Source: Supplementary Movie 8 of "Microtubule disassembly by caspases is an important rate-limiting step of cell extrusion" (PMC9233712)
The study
The authors film the Drosophila pupal notum, a single-layer epithelium on the back of the thorax, where many midline cells die and are expelled (cell extrusion). They ask how caspases, actomyosin and microtubules relate to the shape changes of extruding cells.

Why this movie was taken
It is a high-time-resolution view of microtubule plus ends in the apical region of living notum cells, including an extruding cell and non-extruding cells. No drug or wound is mentioned for it. E-cad::3xmKate marks cell-cell junctions; EB1-GFP binds growing microtubule plus ends and is probably driven by pnr-Gal4 (the genotype table lists E-cad-tdTomato for the related figure, so the exact genotype is unsure). Pupae are about 16 h after pupal formation. Left panel: overlay, E-cad magenta and EB1 green; middle: E-cad alone; right: EB1 alone. The printed clock runs from 00:00 to 08:19 min:s over 500 frames, so about 1 s per frame. Scale bar 5 µm.

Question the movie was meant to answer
How are growing microtubules distributed and oriented in these cells, and does the EB1 signal change over time in an extruding cell compared with its neighbours?

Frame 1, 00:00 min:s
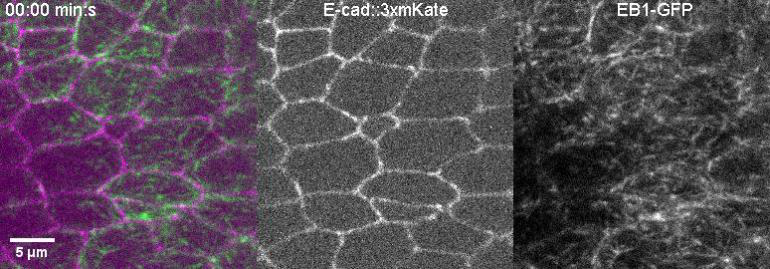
The pupal notum is a one-cell-thick epithelium whose cells are held together by an apical belt of E-cadherin adherens junctions, coupled to contractile actomyosin. Just under the apical surface lies a microtubule meshwork. In many epithelia its minus ends are anchored away from centrosomes, at the apical cortex or junctions, while plus ends grow and shrink. EB1 binds the GTP-rich cap of a growing end, so EB1-GFP reports polymerisation, with weaker binding along the lattice if it is overexpressed. Filming every second should reveal growth direction, and whether a cell leaving the layer alters its growing microtubules.

At the start the epithelium is intact, with continuous E-cadherin outlines around mostly large polygonal cells. One very small cell, wedged among much larger neighbours, has a strongly reduced apical area and is probably being extruded, though a single frame cannot prove it is shrinking. Narrow, elongated cells nearby could be at an earlier stage. EB1 forms dots and short streaks across the apical domains, with denser tracks along some cell borders, so microtubules are probably growing both across the cells and beside junctions. Some large cells look EB1-poor, which may reflect differences in expression or in focal depth on a curved tissue rather than fewer microtubules. Growth direction cannot yet be read.

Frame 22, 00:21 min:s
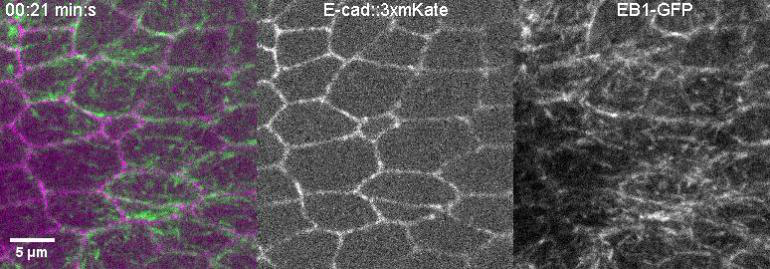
The apical microtubules are remodelling within seconds while the junctions that frame them barely move. Over 21 s the E-cadherin outlines keep nearly the same shape, and the small, presumed extruding cell shows no clear loss of apical area, so any constriction is slower than this window. EB1 streaks, by contrast, appear and vanish between samples a few seconds apart, as expected if plus ends keep growing and then losing their GTP caps.

From about 10 s, EB1 builds up along the lower border of the large cell above the small one, forming a nearly continuous line that reaches the small cell's edge. Microtubules are probably growing alongside this junction, perhaps guided by the cortex, though a slight focal shift could contribute. Inside the small cell, EB1 shows no clear trend.

The EB1-poor large cells on the left now show some filaments, which favours focal depth over absent expression. Many streaks lie along the cells' long axes, but direction of growth remains unresolved.

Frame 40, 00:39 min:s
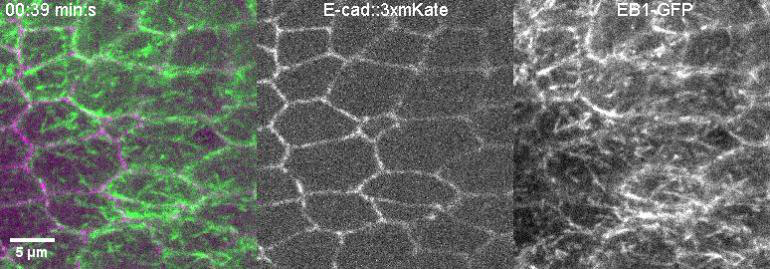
Apical microtubules keep turning over within fixed cell outlines. The tissue-wide EB1 rise between 00:21 and 00:23 is too abrupt and uniform to mean that polymerisation surged: EB1 nearly doubles in bright and dark cells alike while the E-cadherin outlines do not change in sharpness, so a change in EB1 excitation or display scaling is more likely than a focal shift. The small cell gains no EB1 distinct from its neighbours; its apical area is about 8.5 µm², at most a few per cent below the start.

Within that brighter signal, individual streaks still change every few seconds, while the EB1 line along the large cell's border above the small cell persists to 00:39. A single growing cap would have moved on, so this border probably carries a bundle on which successive plus ends grow, or lattice-bound EB1. In the elongated oval cell farther down, streaks increasingly trace the perimeter by 00:37, with a few crossing the interior, consistent with microtubules bending along the cortex of a long cell.

The EB1-poor cells on the left gradually reveal a fine meshwork as right-hand junctions slowly fade, favouring focal depth over absent expression, though new growth may contribute.

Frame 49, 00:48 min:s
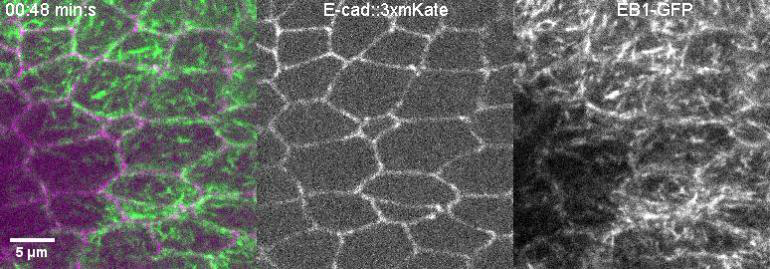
The dominant change is in which layer of the tilted epithelium is sampled, and it shows how apical microtubules are stacked. At 00:40 the right-hand cells lose their E-cadherin outlines while EB1 filaments fill the left-hand cells. By 00:42 the right-hand junctions sharpen, leftmost junctions dim and EB1 nearly disappears from the left-hand cells, returning partly at 00:46. Mass depolymerisation would not dim junctions too or reverse so fast, so the plane has probably moved apically, above much of the left cells' meshwork. This strengthens the focal-depth explanation.

Where focus holds, the EB1 line above the small cell persists, and a short bright streak inside the large cell above it stays in place from 00:42 to 00:48. A lone growing cap should move measurably in six seconds, so some streaks probably mark bundles or lattice-bound EB1.

The small cell keeps its apical area and shows no distinct EB1 gain; focal shifts this size make brief intensity comparisons unsafe.

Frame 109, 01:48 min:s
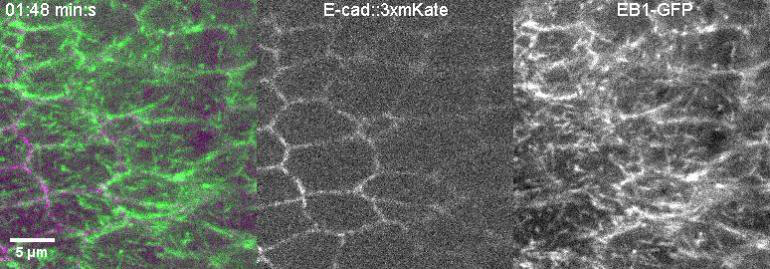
The apical microtubules of these cells grow along their borders in both directions. On the EB1 line above the small cell, separate plus ends slide away from a shared starting point toward opposite ends of the border at about 0.1 µm/s. This line is therefore a track used by successive growing microtubules, not one stationary cap. In histoblasts, several plus ends likewise leave the same apical spot, perhaps Patronin foci (PMC8335404). The track above the small cell lasts until 01:38 and similar ones appear along borders farther left. By contrast, an oblique, roughly parallel array in the large cell above the small one is prominent at 00:58 and largely gone by 01:18, though depth could contribute.

The plane probably sinks basally through the tilted epithelium meanwhile: right-hand E-cadherin outlines fade steadily and vanish abruptly at the very end, yet EB1 filaments remain there, while left-hand cells keep junctions and gain filaments. The meshwork thus extends below the junctions, and adhesion need not be lost.

The small cell shrinks only slightly, to about 7.8 µm² by 01:40, while its larger neighbours do not. No moving EB1 streak was followed inside it, though equal patches of its neighbours held one to three; by 01:48 its junctions are too faint to judge.

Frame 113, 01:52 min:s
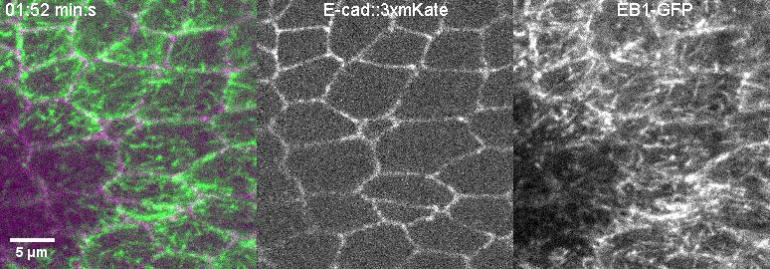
The epithelium and its microtubules are intact: cells that had lost their junctional outlines recover them within one second, confirming that adhesion was never lost. At 01:49 right-hand E-cadherin sharpens while left-hand junctions dim and EB1 almost vanishes from the left and lower-left cells. By 01:52 filaments return progressively, mostly from the upper right, and left-hand junctions reappear. Depolymerisation and regrowth would not track junction visibility, so the plane probably jumped apically, then sank again.

That passage samples the stacked meshwork: near the apical surface the large cell above the small one shows only a few short streaks, and within three seconds a dense network surrounds them. One oblique streak stays nearly in place at 01:49–01:50, too brief to judge growth.

The small cell is outlined again with similar apical area. A bright EB1 cluster persists beside it, at the lower corner of the large cell above, perhaps where several tracks converge, but the small cell's interior shows no distinct gain.

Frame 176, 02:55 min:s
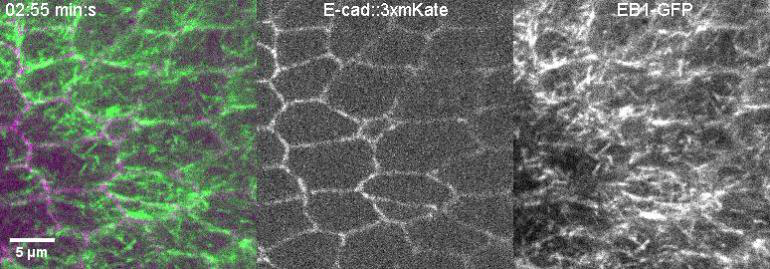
The small cell is slowly constricting while the other cells keep their junctions and keep turning over their microtubules. Its E-cadherin outline encloses about 7.8 µm² at 01:57 and about 7.0 µm² by 02:55, from 8.8 µm² at the start, whereas the large cell to its right hardly changes, so early extrusion is now the better reading. Its interior holds almost no moving EB1 streaks although equal patches of its neighbours do; a bright EB1 patch at 02:55 lies just beside it.

In the oval cell, plus ends that start near the middle of its upper border from about 02:16 travel along it toward one tip at about 0.1 µm/s, and a denser array follows its long axis, so growth is probably guided by the cortex. The large EB1-poor cell below and left of the small cell shows how sparse the uppermost meshwork is: at 02:02 it has a few isolated, variously oriented streaks, about 1–2 µm long, and by 02:55 more occupy its right side.

The focal plane probably sinks slowly through the tilted tissue, apart from a small apical step at 02:08: right-hand outlines fade and EB1 filaments spread into left-hand cells, so that spread is not a wave of polymerisation.

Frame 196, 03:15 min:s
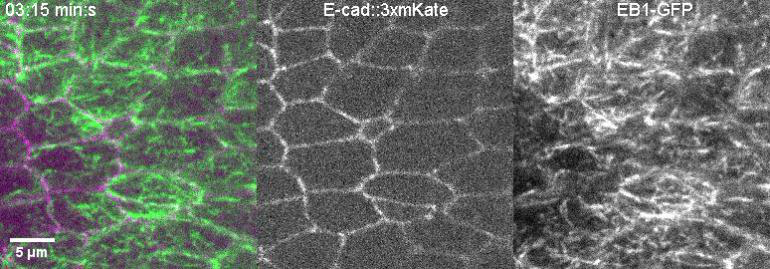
The apical microtubules settle into a pattern that follows cell outlines, now seen clearly because the focal plane probably jumped apically again by 02:58 and then sank. Right-hand junctions sharpen as EB1 dims in the lower-left cells, then filaments return there over about 15 s.

The oval cell shows it best: from about 03:08 EB1 increasingly outlines its perimeter, with two tracks converging at its left tip, leaving fewer streaks across the interior. EB1 also traces the upper border of the EB1-poor cell, a short junction below it and the large cell's oblique border leading to the small cell. This supports the idea that growing microtubules are guided along the cortex, although deeper focus could itself favour junctional tracks.

The small cell continues its slow constriction, to about 6.8 µm², roughly a fifth to a quarter less than at the start. From about 03:05 a hooked EB1 streak persists at its upper-right vertex, but it could belong to a neighbour, and the small cell's interior remains comparatively dim. A medial EB1 build-up is therefore not evident.

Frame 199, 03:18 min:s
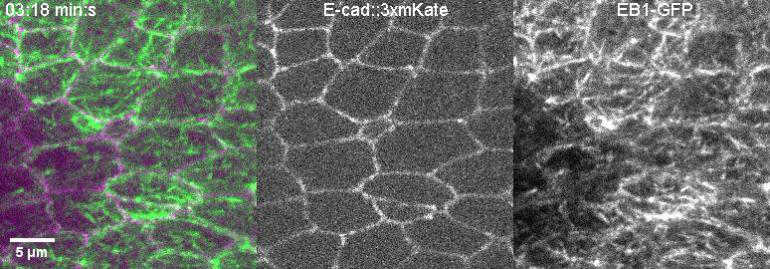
The border-following microtubules lie mostly just below the most apical level, and they outlast a brief change in sampling depth. At 03:16 the right-hand junctions sharpen, left-hand junctions dim and EB1 almost disappears from the lower-left cells, so the plane probably jumped apically again. By 03:18 the arched track along the EB1-poor cell's upper border and the two tracks meeting at the oval cell's left tip have returned in nearly the same places. Fresh regrowth would be unlikely to rebuild the same pattern in two seconds, so these are probably standing tracks. The gradual "settling" I described up to 03:15 was therefore probably, at least in part, the plane sinking onto them.

EB1 beside the small cell, in the lower corner of the large cell above, stays visible throughout, as does the streak along the oval cell's lower side, so these dense arrays probably reach further apically. The small cell keeps its apical area, and its interior stays dim.

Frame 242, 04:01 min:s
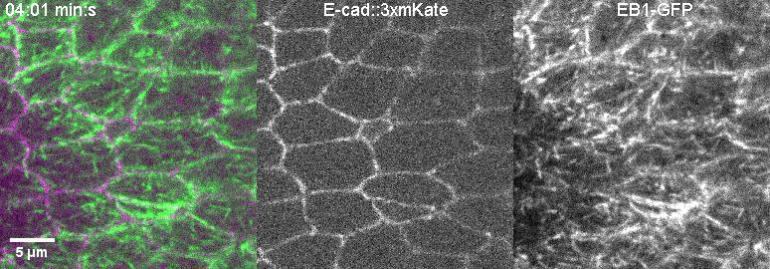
Microtubules in these cells reorganise over tens of seconds while most junctional outlines hold. The arched track on the EB1-poor cell's upper border is still clear at 03:25 but has broken into short, variously oriented streaks by 03:40. Beside the small cell, the compact EB1 cluster opens into oblique streaks, then disperses. This tempers my "standing tracks" reading: they outlast brief focal jumps, but last well under a minute here.

Along the oval cell's lower border, shared with a narrow cell, dense EB1 resolves from about 03:40 into several long, nearly parallel filaments running with the cells' long axis. Within them, EB1 streaks slide away from the middle toward both tips at about 0.1 µm/s, so these bundles carry repeated plus-end growth in opposite directions rather than only static EB1-decorated lattice. In embryonic epidermis, growing microtubules likewise zip along cell boundaries (PMC5093320).

Right-hand E-cadherin fades gradually while left-hand cells gain filaments, so slow basal drift probably contributes to the visible pattern. The small cell measures about 6.5 µm², roughly a quarter below its starting area; streaks pass around or over it, without a distinct medial EB1 gain.

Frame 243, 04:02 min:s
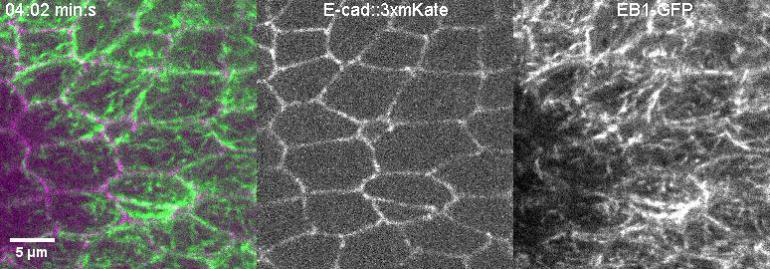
The microtubule network shows its layering again. Within one second the right-hand E-cadherin outlines sharpen, the leftmost junctions dim and EB1 falls across the left-hand cells, most clearly in the EB1-poor cell and those to its left. Loss of junctional and microtubule signal together, while junctions sharpen elsewhere, points to another apical jump of the focal plane rather than depolymerisation.

What survives the jump is informative. The long parallel filaments along the oval cell's lower border, the oblique streaks in the large cell above the small one and a short curved streak on the EB1-poor cell's left border all stay nearly in place, so these arrays probably reach close to the apical junctions, while the finer meshwork lies deeper.

The small cell is crisply outlined again, without measurable constriction. Compact EB1 patches persist at its left corner and lower-right edge, but they could belong to it or its neighbours, and one second cannot show a gain.

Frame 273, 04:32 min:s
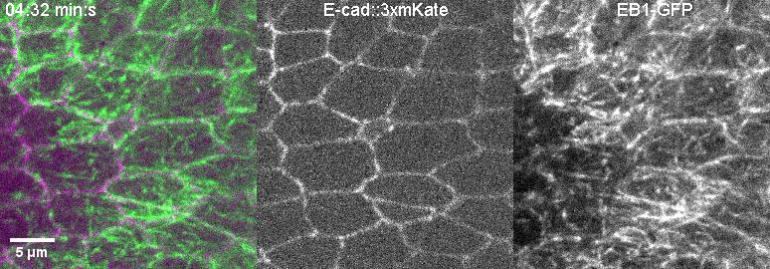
EB1-labelled microtubules frame the small cell rather than fill it. At 04:07 the compact EB1 patch at its left corner extends into an oblique streak running away from the cell, and by 04:17 that cluster has dispersed. From then on, the small cell's interior is a dim patch bordered by EB1 tracks, with a streak along its lower-right edge that stays in place to 04:32. That streak is probably a border bundle, though it could lie in the neighbour. The small cell's E-cadherin outline changes little in these 30 s, but at about 6.4 µm² it is more than a quarter below its starting area, so it constricts over minutes without a medial EB1 gain.

The oval cell's dense lower filaments spread into a fuller array, with EB1 tracing its upper-left border by 04:27. The large cell right of the small one shows a continuous upper-border track at 04:32 around a dim interior. Right-hand junctions fade gradually as some left-hand cells gain filaments, so slow basal drift probably helps to expose these border tracks, alongside real turnover.

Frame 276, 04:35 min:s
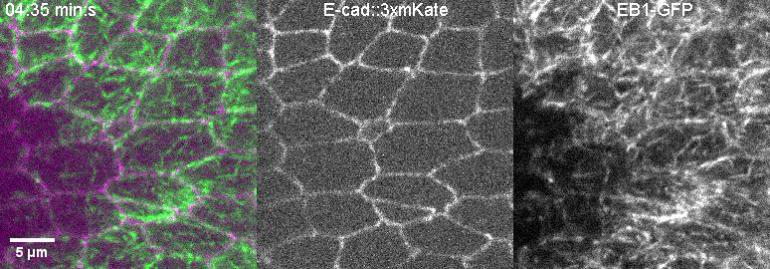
The apical microtubule network is intact, although nearly all of it, along with the junctions, drops out at 04:33. E-cadherin and EB1 then return together within two seconds, sweeping from the upper right toward the lower left, so the focal plane probably jumped above much of the tilted tissue and sank back. Neither adhesion nor microtubules could plausibly be lost and rebuilt so fast in the same places.

At the most apical level, EB1 survives as a few compact spots, including one at the small cell's upper-left corner and another at a vertex between larger cells farther up. Microtubule ends may therefore reach highest near cell vertices, and this is not special to the small cell. EB1 among the oval and narrow cells also persists, supporting an apical position for that array.

By 04:35 the upper-border track of the large cell to the right is less continuous and the streak at the small cell's lower-right edge is shorter, as expected if both lie slightly deeper. The small cell keeps its area, without a distinct medial EB1 gain.

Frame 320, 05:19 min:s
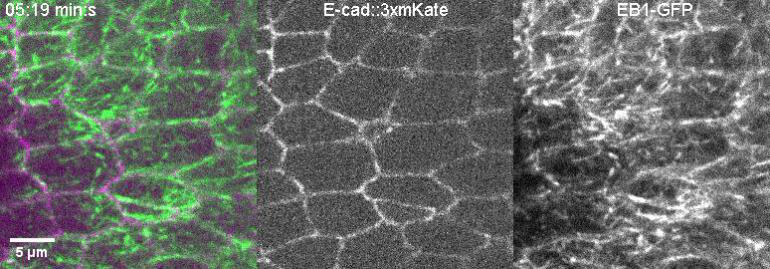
The oval and narrow cells extend their microtubule array toward one tip. Along their shared border, bright EB1 advances about 5 µm between 04:45 and 05:15, at 0.1–0.15 µm/s, toward the end that abuts the EB1-poor cell. From about 05:04 it forms long curved tracks around a darker interior of the oval cell. Right-hand junctions fade gradually as left-hand ones sharpen, so slow basal drift contributes to what is exposed, but a steadily advancing front along the border is better explained by plus-end growth.

The EB1-poor cell below and left of the small cell changes similarly. At 04:50 it has only a few short interior streaks; a sparse mesh appears by 05:04, and by 05:19 EB1 marks its left and lower-left borders and forms short streaks just inside its right border, around a dim centre.

From about 04:50, EB1 also lines the lower-left border of the large cell above the small one, and oblique streaks gather there by 05:19. This accumulation lies mainly outside the small cell, whose interior shows no distinct gain. Its outline blurs but still encloses about 5.9 µm², a third below the start, with little further loss in this interval.

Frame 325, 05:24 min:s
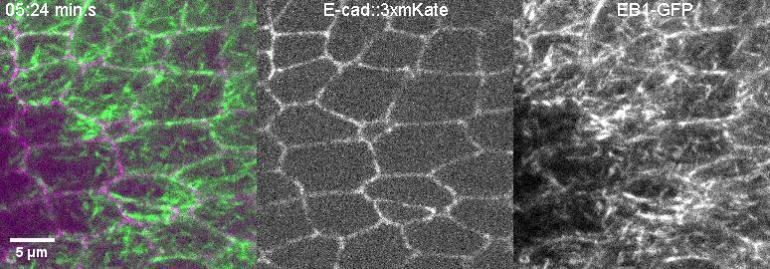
The microtubules of the left-hand cells drop out and return too fast to have disassembled, so this is mostly another apical focal jump. EB1 nearly vanishes there at 05:20 as right-hand junctions sharpen, recovers by 05:21–05:22, then dims partly again. Junction and EB1 visibility do not always match within a time point, probably because the channels are recorded slightly apart.

In the EB1-poor cell, the lower-left border track, right-border spots and a short interior streak reappear in nearly the same places, favouring standing structures over single growing caps. The oval cell keeps its dark centre even at the apical level, so basal drift alone does not explain its perimeter pattern.

Beside the small cell, several EB1 streaks converge near its left corner from 05:21. Some appear to lie in its left-hand neighbour, not only in the large cell above as I wrote. The small cell's outline changes little, with no clear medial EB1 gain.

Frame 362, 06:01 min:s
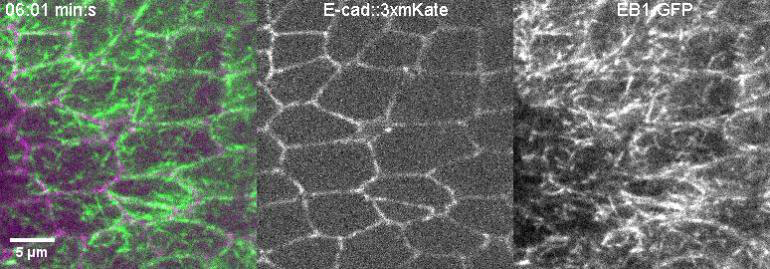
The microtubules beside the small cell reorganise, with the dense EB1 cluster near its left corner not lasting. Still compact at 05:30, it opens into a fan of tracks by 05:36–05:42 and is mostly separate oblique streaks by 06:01. Its individual tracks probably turned over, although slow basal drift until about 05:49 and another apparent apical jump by 05:55 also contribute. The small cell's interior remains comparatively dim between these tracks, without a sustained medial EB1 gain; its tiny, blurred outline does not support measurable constriction.

Non-extruding cells show the same kind of remodelling. A long, straight EB1 track appears near the upper-left border of the large cell above by 05:49 and partly persists at 05:55. The large cell right of the small one gains a curved track around its left end. In the oval cell, parallel filaments persist through both focal levels around a narrow dark area, strengthening the view that this is an apical bundle array aligned with cell shape.

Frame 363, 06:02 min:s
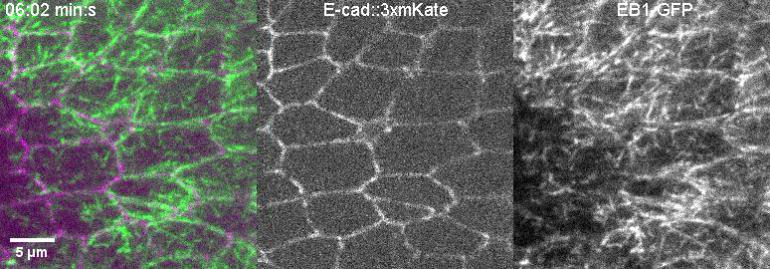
The EB1-poor cell and its left-hand neighbours lose much of their visible microtubule mesh within one second, while E-cadherin outlines stay equally sharp across the field. Adhesion and cell shape are therefore unchanged. This could be the start of another apical focal shift, caught by EB1 before E-cadherin if the two are recorded slightly apart. A real loss confined to these cells is possible but would have to be very fast, so I cannot read it as disassembly.

What stays in place separates fine mesh from denser arrays. In the EB1-poor cell, the fine interior signal fades, but the arched track at its lower-left border and a short oblique streak near its right side persist. A ring-like EB1 track in a cell below also holds its shape, so non-extruding cells can carry curved arrays close to the junctional level.

The small cell's outline does not change measurably. An EB1 streak remains along its lower-right edge, and its interior stays comparatively dim. One second across a probable focal shift cannot test for a medial gain.

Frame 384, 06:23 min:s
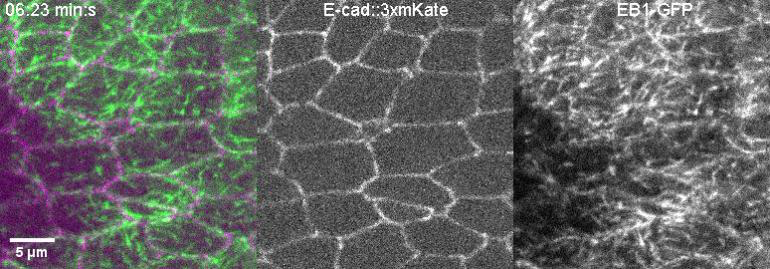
The microtubules around the small cell rearrange while its dim interior gains no sustained EB1. The streak along its lower-right edge fades by about 06:12, and by 06:16 a curved track runs under the cell while two oblique tracks converge above it, framing a rounded dim patch at 06:20. The lower-left border track of the large cell above lasts to 06:16, then fragments. Both changes fit turnover of border arrays rather than medial assembly. The small cell's apical area is about 5.1 µm² by 06:20, some 40% below the start, so it continues to constrict while EB1 remains around it.

Non-extruding cells remodel similarly: the ring-like array below the EB1-poor cell disperses, and by 06:23 several tracks converge at the vertex by the narrow cell's left tip, perhaps guided by junctions.

Right-hand junctions sharpen and left-hand ones dim in a single step at 06:03, as the EB1-poor cell darkens, which confirms an abrupt apical focal jump. For the next 20 s junction sharpness and EB1 in that cell are steady, so the rearrangements seen after 06:03 are probably real turnover.

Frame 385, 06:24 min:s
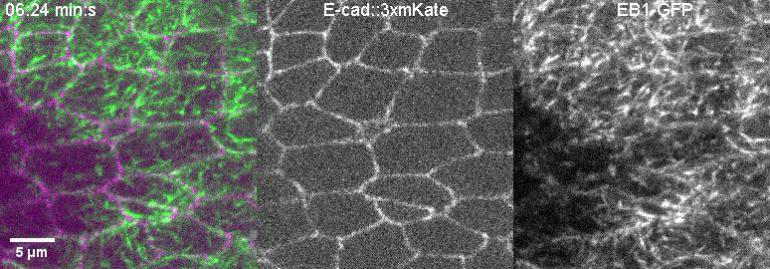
The fine microtubule mesh of the EB1-poor cell and its lower-left neighbours fades further within one second, while their junctional outlines hold and those of the oval and narrow cells stay crisp. This is probably a small continuation of the apical focal shift, since mesh-wide depolymerisation is unlikely on this timescale.

The denser structures separate in an informative way. Of the tracks meeting near the narrow cell's left tip, the upper, bright oblique segment stays in place, whereas the lower arm dims and breaks up. The upper segment therefore probably lies closer to the apical junctions, as a short bundle or EB1-decorated lattice, although turnover could also thin the lower arm. A compact EB1 spot just inside the EB1-poor cell's right border does not move either, unlike a freely growing plus end.

The small cell keeps its area, with a streak still beneath its dim interior and no medial EB1 gain.

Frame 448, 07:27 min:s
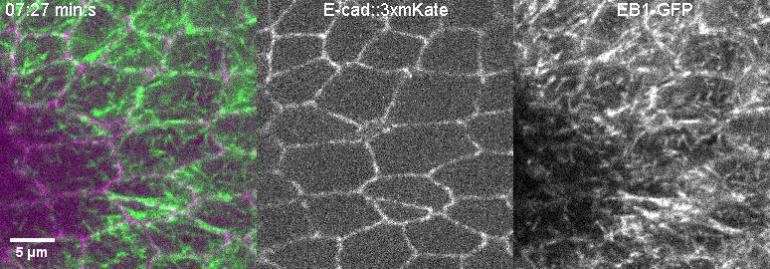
The small cell's apex closes further and its junctional belt loses definition. Its traceable area falls from about 5.1 µm² to roughly 4 µm², less than half its starting size, though the outline is now hard to follow. At the same time a diffuse E-cadherin haze rises inside it, while the interior of the large cell above stays unchanged. Its junctions may be folding or sinking as the apex narrows, and this fits late extrusion. No medial EB1 gain accompanies it, and moving EB1 streaks remain absent from its interior although neighbours have them.

The microtubules of the oval and narrow cells realign with the cells' long axes. Clustered EB1 along their shared border at 06:34–06:45 gives way by 06:56 to long, nearly parallel tracks, which persist to 07:27 as finer streaks change around them. Right-hand junctions stay sharp, so basal drift explains little here; guidance by the cortex of a confined cell is probable. Both cells are slightly smaller than at the start, but neither closes like the small cell.

In the large cell right of the small one, EB1 lines the upper border from 06:56, with plus ends travelling along it in both directions.

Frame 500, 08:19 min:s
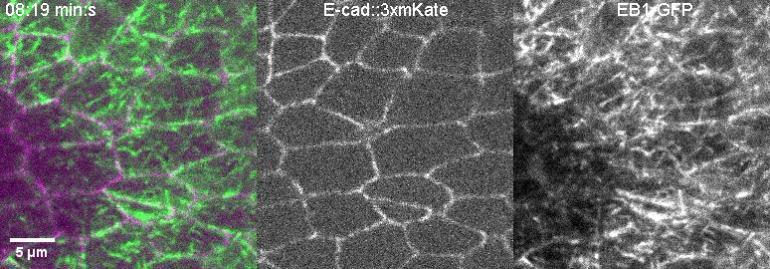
The small cell is still closing as the movie ends. Its E-cadherin outline has dissolved into a haze between the ends of the surrounding junctions, which remain roughly 3 µm apart, so its area is well below half the start but cannot be traced reliably, and expulsion is not seen. EB1 stays around it and no distinct medial gain appears.

Microtubules elsewhere turn over while junctions hold. EB1 along the oblique border leading to the small cell is strong at 07:36 but dispersed by 07:44, so that border array was short-lived. In the large cell above the small one, scattered short filaments give way after about 08:02 to oblique, partly parallel streaks, which are clear at 08:19. By contrast, the oval and narrow cells keep dense tracks along their long axes for the whole interval, so elongated cells probably guide or bundle their microtubules more durably. The EB1-poor cell stays dark, which still fits a plane above its mesh better than microtubule loss.

Followed second by second, EB1 streaks move at about 0.1 µm/s in both directions along the cells' axes, so plus ends of opposite polarity share the same cells.

